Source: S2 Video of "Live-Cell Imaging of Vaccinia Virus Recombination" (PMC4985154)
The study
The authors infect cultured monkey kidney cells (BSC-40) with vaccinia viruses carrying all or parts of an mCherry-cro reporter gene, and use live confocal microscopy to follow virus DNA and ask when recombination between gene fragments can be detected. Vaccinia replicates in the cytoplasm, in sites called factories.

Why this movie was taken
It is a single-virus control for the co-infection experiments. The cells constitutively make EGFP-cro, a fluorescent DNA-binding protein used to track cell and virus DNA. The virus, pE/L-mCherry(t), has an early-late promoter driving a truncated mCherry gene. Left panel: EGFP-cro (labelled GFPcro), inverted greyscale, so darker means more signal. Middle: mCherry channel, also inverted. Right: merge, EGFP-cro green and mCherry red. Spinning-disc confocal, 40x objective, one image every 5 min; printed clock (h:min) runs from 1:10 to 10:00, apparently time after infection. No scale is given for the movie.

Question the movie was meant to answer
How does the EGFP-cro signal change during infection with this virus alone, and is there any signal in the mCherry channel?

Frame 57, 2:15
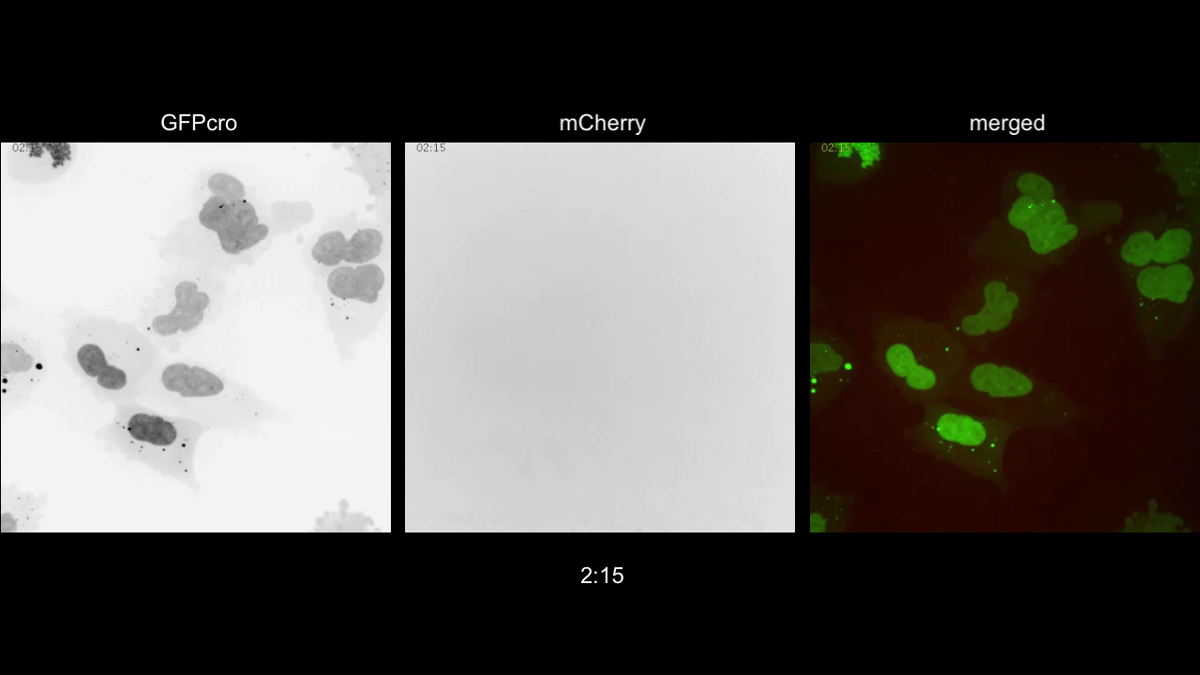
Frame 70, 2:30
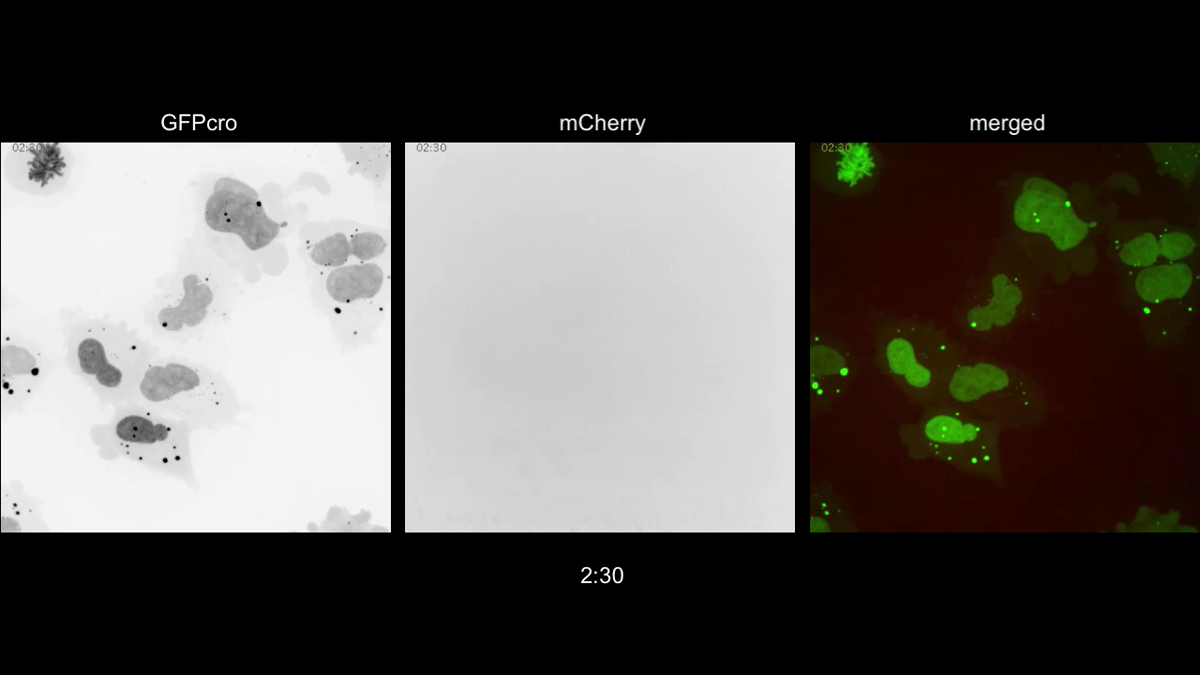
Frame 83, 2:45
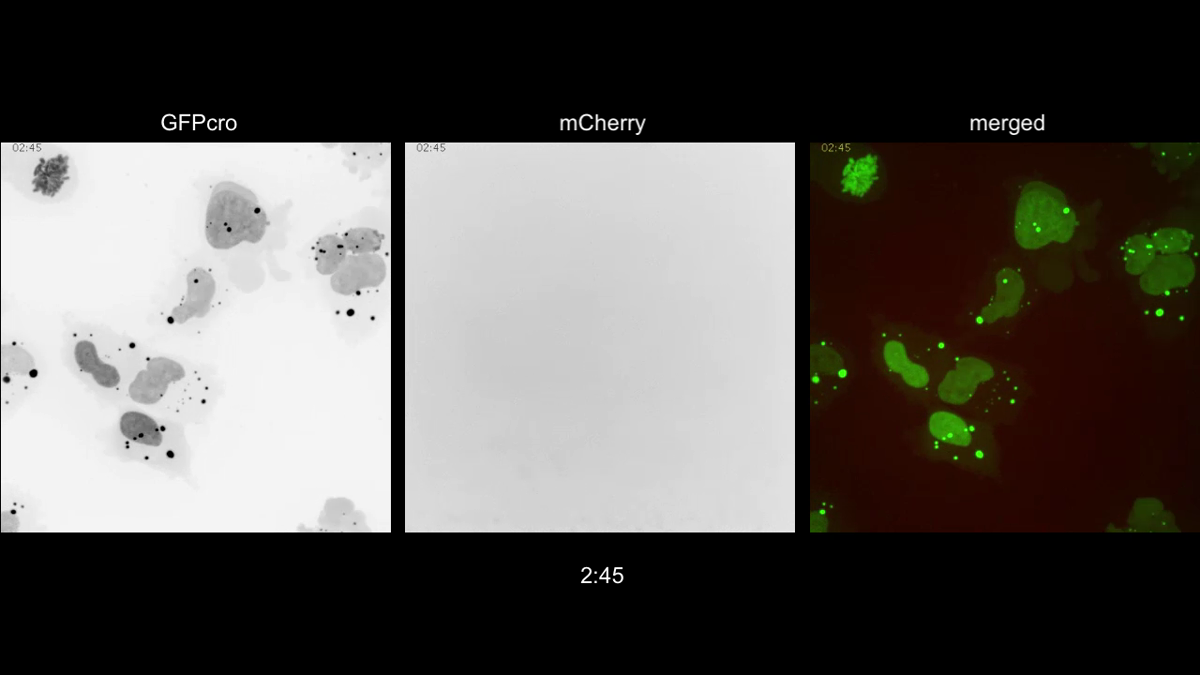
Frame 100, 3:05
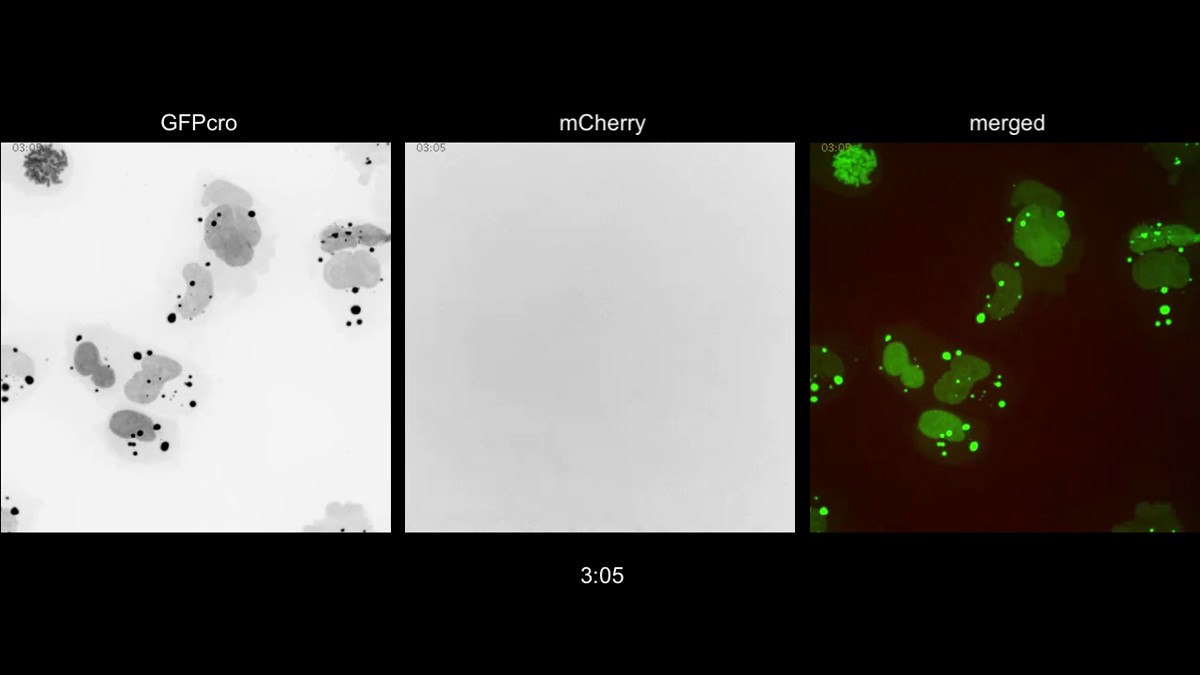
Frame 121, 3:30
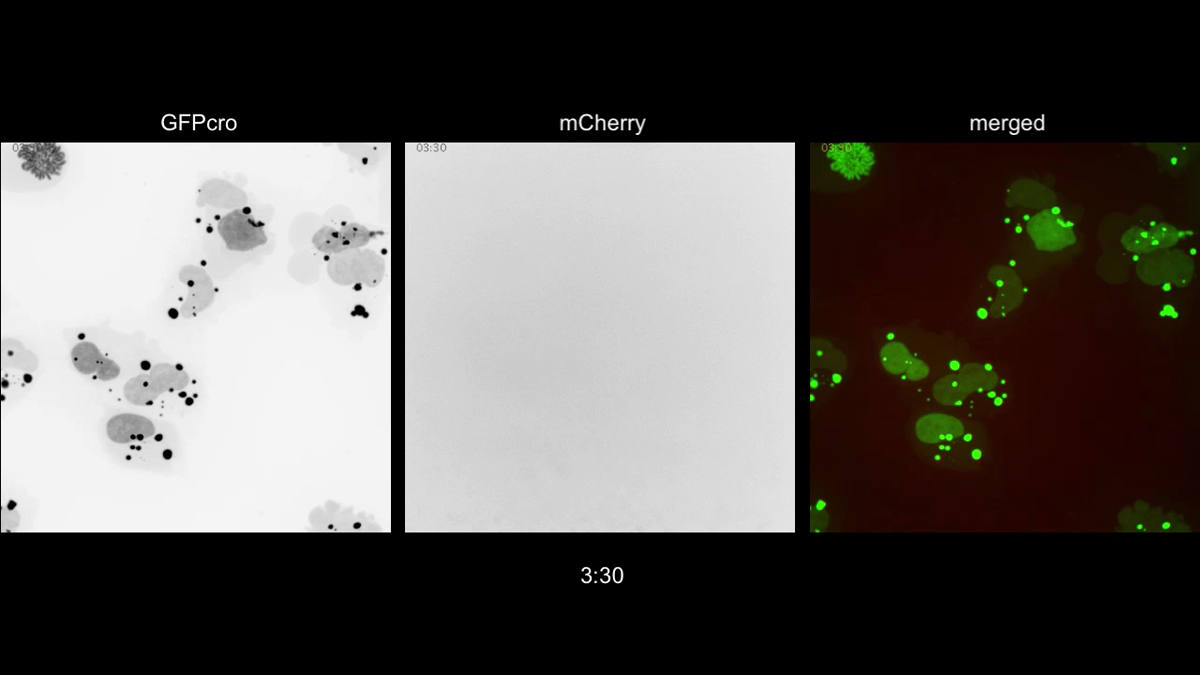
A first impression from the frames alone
Many early EGFP-cro points never become factories; one early focus dominates. Seen: around the central nucleus many fine points flank the nucleus at 2:15-2:40, but only a few remain by 3:05. The focus at the nucleus's lower pole leads throughout, while small points along the nucleus remain small past 3:55. The long-nucleus cell's scatter also thins to fewer foci. Known: factories are reported to start from single infecting particles. Inference: most detected genomes may fail, be silenced, leave the focal plane or be absorbed by leading factories. If real, competition or abortive genomes would limit how many templates can recombine.

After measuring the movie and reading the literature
Nine of ten followed virus spots grew
In one cell infected with vaccinia virus, nine of ten tiny DNA spots followed by hand brightened and one stayed faint, while one early spot stayed far ahead; what became of the faintest early spots could not be followed.

The early fate of the faintest points is untested here. The automatic test for merging came out negative: track ends had a close neighbour no more often than spots that continued, in all three cells. Conservation of signal could not be tested because bright foci saturate.

Vaccinia DNA uncoated in the cytoplasm collects EGFP-cro and appears as points that become factories. The first reader saw many points around the central nucleus at 2:15-2:40, few by 3:05, with one focus leading, and suggested failure, silencing, focus loss or absorption.

The leader is real in that cell: about six times the second focus at 2:15 and about three times at 4:00. The early thinning is not there. Detector counts are 11 at 2:40 and 3:00 and 9 to 3:50; a lower threshold gives 9-11 from 2:50 to 3:20. By eye there are perhaps 15 at 2:30, many at the noise limit, and 11 at 3:05, which leaves room for some loss. In the lower-right cell counts fall mainly after 3:20. The bottom cell does thin early, 12 at 2:20 to 7 at 2:40. So one of three cells counted thins early.

Of ten foci followed in the central cell, nine grew and one stayed faint from 3:00 to 4:10. They were chosen because they could be followed, so this cannot be extended to all points.

Some foci meet and then appear as one body: two large ones in the bottom cell between 2:30 and 2:35, the lower-right clump, and F at the leader. That these are fusions, and that fusion accounts for falling counts, is inferred, with support from the authors' measured example in a co-infected cell (S2 Fig). S1 shows a rise and slow fall in its one usable box of three.

Competition is unproven. Foci D and I grew more slowly than the leader from similar signal, but C kept pace with the earlier B. The nucleus also loses signal, median 80 to 45 between 2:00 and 4:00, so late foci may have less label, and bleaching may add to that.

The paper reports puncta, migration and fusion and says a few factories never fuse; Fig 1B shows this virus only at 8 h. The nearest paper opened, a review, gives 2-3 fusions in 4 h for five factories. What is left is one cell's leader ratio and one stalled spot.

Verdict: leader confirmed in one cell; thinning not confirmed where described; failing genomes neither shown nor excluded. Z-stacks with an independent DNA label would decide.

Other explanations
1. Most genomes fail or are silenced: about 8%; a minority failing is possible and untested. For: X stalls (1 of 10); about 15 to 11 points by eye; of 143 automatic track ends in three cells, 59 were isolated (27 dim, 32 bright). Against: no early count collapse in the central cell; isolated bright ends include many linking failures, since bright foci are still present afterwards (inference).
2. The leader holds others back: about 10% as main cause. For: from similar signal, A gains to 7872 in 30 min, D goes 781 to 2085, I 633 to 1058. Against: C (614 to 3342) does as well as the earlier B (591 to 3102), so later is not always slower; label loss and saturation also fit.
3. Focus: about 50% as a contributor. Live z-stacks are not mentioned in the passages read; points come and go near the nucleus.
4. Noise and compression inflating the early count: likely contributor; lowering the threshold adds many hits, partly nuclear texture.
5. Absorption by leading foci, one of the reader's own options: seen as a possible event once for the leader (F), not shown as the usual fate.

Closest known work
Nearest: PMC9415595, Poxvirus Recombination review (opened, passages): five starting factories give 2-3 collisions and fusions in the first 4 h; first collision within 20 min with about 10 factories, over an hour with two. Same growth-and-fusion process; no stalled points or leader in what I read.
PMC4985154 (opened): same movie, fusion reported; no fate counts.
PMC6964908 (opened, passages): early collisions in the same reporter cells, some factories escape, DNA synthesis falls later.
PMC7760631 (opened, passages): tagged genomes at about 21-24 h; says spots might include aborted DNA, untested.
Ref 25 (Lin and Evans 2010), probably the original: not in the open collection, not read.
Left as new: only one cell's leader ratio and one stalled spot, both descriptive.

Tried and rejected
Multiscale LoG counts: dominated by nuclear texture. Whole-field counts (79 at 2:15, 114 at 2:50, 93 at 3:55): include the mitotic cell and clock. Automatic fate from track ends: 84 of 143 near a neighbour, which looked like merging, but equal to or below the rate among continuing spots, so rejected as evidence. S1 edge boxes: frame exit. My first version said most points grow or merge; narrowed to the ten followed in one cell.

